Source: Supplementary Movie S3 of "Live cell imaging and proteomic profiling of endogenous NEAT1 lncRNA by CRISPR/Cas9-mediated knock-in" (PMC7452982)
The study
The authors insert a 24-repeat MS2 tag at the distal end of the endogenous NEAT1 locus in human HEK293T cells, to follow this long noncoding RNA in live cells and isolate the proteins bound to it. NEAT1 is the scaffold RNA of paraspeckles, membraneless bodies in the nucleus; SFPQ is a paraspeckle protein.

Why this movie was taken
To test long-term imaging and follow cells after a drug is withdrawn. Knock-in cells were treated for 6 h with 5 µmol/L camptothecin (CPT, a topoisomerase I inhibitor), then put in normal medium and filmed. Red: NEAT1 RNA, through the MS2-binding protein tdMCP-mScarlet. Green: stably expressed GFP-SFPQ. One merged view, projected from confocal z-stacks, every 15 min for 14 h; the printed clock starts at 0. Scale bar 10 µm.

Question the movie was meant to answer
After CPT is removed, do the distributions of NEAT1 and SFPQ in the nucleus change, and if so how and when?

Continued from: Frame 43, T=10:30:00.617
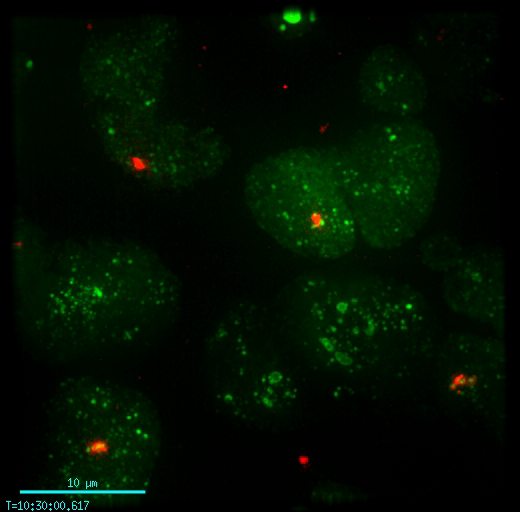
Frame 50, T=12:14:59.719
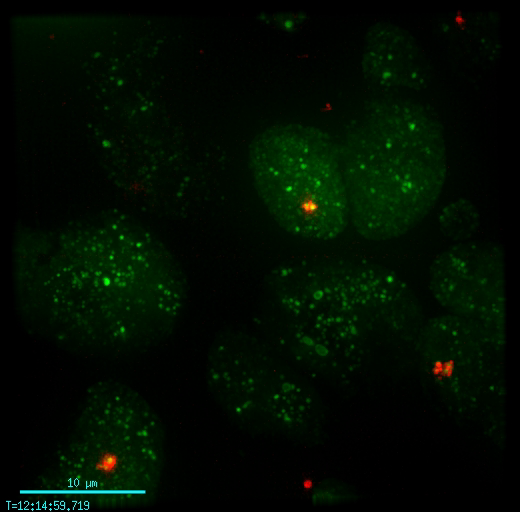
NEAT1 and SFPQ now share assemblies in three nuclei, with the lower-left and lower-right ones the steadiest, so paraspeckle rebuilding looks durable there. At the lower right, NEAT1 stays lobed, drawing into a tighter cluster about 1.5 µm wide with several SFPQ spots inside. This fits several paraspeckles bunched together, each with an SFPQ core and a NEAT1 rim. The lower-left cluster shortened and rounded but kept its SFPQ. The central focus kept its SFPQ while its NEAT1 halo broadened, then lost over a third of its NEAT1 signal after 11:45, perhaps reflecting uneven transcription.

SFPQ release continues: the largest accumulation's coarse bodies gave way to finer specks and its remaining rings dimmed, while the left-edge nucleus now has SFPQ specks spread more widely through it.

In the upper-left nucleus, NEAT1 dimmed from about 11:30 and nearly vanished in the last 15 minutes, while the SFPQ haze faded with it, so the nucleus more likely left the imaged depth than selectively lost NEAT1. The central lobes parted by 11:30 into two smooth ovals with a dark gap between them, which favours two nuclei over one lobed nucleus.

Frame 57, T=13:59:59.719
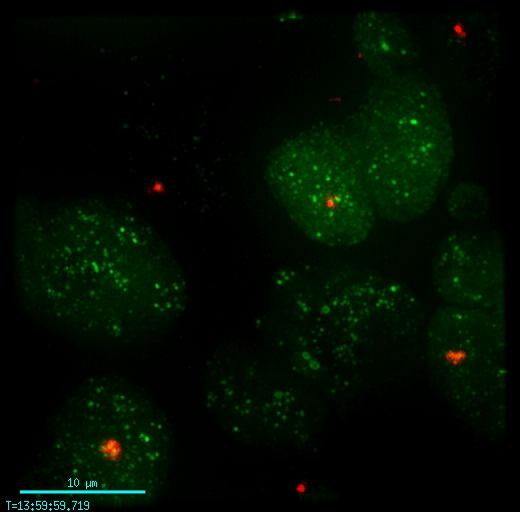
NEAT1 and SFPQ keep their shared assemblies, but recovery remains uneven at 14 h. The lower-left cluster rounds into a lobed body nearly 2 µm wide with several SFPQ spots inside, and the lower-right one flattens into a bar without losing its SFPQ. Both fit bunched paraspeckles rearranging or turning. The central focus regains a halo until about 13:15, then loses it and shrinks to little more than half its earlier NEAT1 signal, leaving SFPQ partly beside it, so assembly there is not stable.

In the upper-left nucleus, NEAT1 stays a faint smear for over an hour, then returns as a compact focus by 13:45 while SFPQ fades to sparse specks. Without visible daughter nuclei, movement through the imaged depth fits better than division, though RNA dispersal and regrowth remain possible.

SFPQ spreads more evenly in the left-edge nucleus, whereas the slowest cell keeps crowded specks and small, rounder rings. Overall, SFPQ leaves its coats within minutes to many hours, depending on the cell, and durable NEAT1–SFPQ assemblies follow hours later in some nuclei.

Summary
NEAT1 is the RNA scaffold of paraspeckles. SFPQ binds it there but also occupies the nucleoplasm. At the start, after 6 h of camptothecin, SFPQ was packed into masses 2–6 µm wide, and nuclear NEAT1 was reduced to faint specks and haze; the brightest reporter clusters lay between nuclei and were probably debris. Rims and dim cores, exposed as the masses opened, suggest coats on nucleoli, though no nucleolar marker confirms this. In other work camptothecin sends FUS, another paraspeckle protein, to nucleoli, and it leaves as transcription recovers (PMC6391683).

SFPQ began leaving some coats within 15 minutes. The upper-left coat lost over half its SFPQ by 0:45 and nearly 90% by 1:30; the largest central one lost about 80% by 2:45. Slower cells first broke their coats into droplets with no net loss (until about 3:00), then lost SFPQ: the largest from about 4:00, the left-edge one only from about 7:00. By 14 h their SFPQ was scattered, with a few rings left. Haze in the central nucleus held steady, so bleaching does not explain the losses.

NEAT1 overlapped SFPQ only intermittently at first. Associations lasted longer from about 4:15, and larger shared bodies grew after about 9:00, reaching nearly 2 µm. Resumed transcription probably drives both changes, by supplying new RNA that binds SFPQ and new NEAT1 that builds paraspeckles, but transcription was not measured.

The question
Yes, both distributions change. SFPQ moves from compact masses (0:00) through shells and droplets (1:15, 2:45) to dispersed specks and haze (5:30 in fast cells, 14:00 in nearly all). NEAT1 later forms SFPQ-containing clusters in some nuclei: small at 5:30, large in the lower-left and lower-right nuclei at 14:00. In the central nucleus, followed from early on, SFPQ release precedes lasting association, which weakens again by 14:00.

The movie answers clearly for SFPQ and partly for NEAT1. Few NEAT1-positive nuclei could be followed, several drifted through the field or focus, and projection can superimpose signals. A companion film from the study, probably taken under drug, shows SFPQ gathering into similar masses and keeping them while NEAT1 fades. Without matched untreated or continuously treated cells, this movie alone cannot show that withdrawal caused the changes or that recovery is complete.

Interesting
1. SFPQ coats tear into beads, round up and sometimes become hollow rings (1:15–7:00), and the beads form before SFPQ is lost. This could be a fluid condensate losing adhesion to its core, with another phase inside the rings. I am confident of the shapes and order, less of the mechanism. Photobleaching recovery, a nucleolar marker and super-resolution imaging would test it.

2. Neighbouring cells differ in SFPQ release by many hours. Cell-cycle stage, DNA damage or GFP-SFPQ level could set the pace. The difference is clear, its cause a guess. Imaging with cell-cycle and damage reporters, plus nascent-RNA labelling, could separate these.

3. SFPQ disperses in several nuclei without a visible NEAT1 cluster, including the left-edge nucleus and the slowest cell at 14 h. Release may not need paraspeckle assembly, and other RNAs may take up SFPQ. I am moderately sure, since untagged or dim NEAT1 would be missed, and most of these nuclei show hardly any reporter background. Repeating the washout in NEAT1-knockout cells, with RNA FISH in parental cells, would test this.

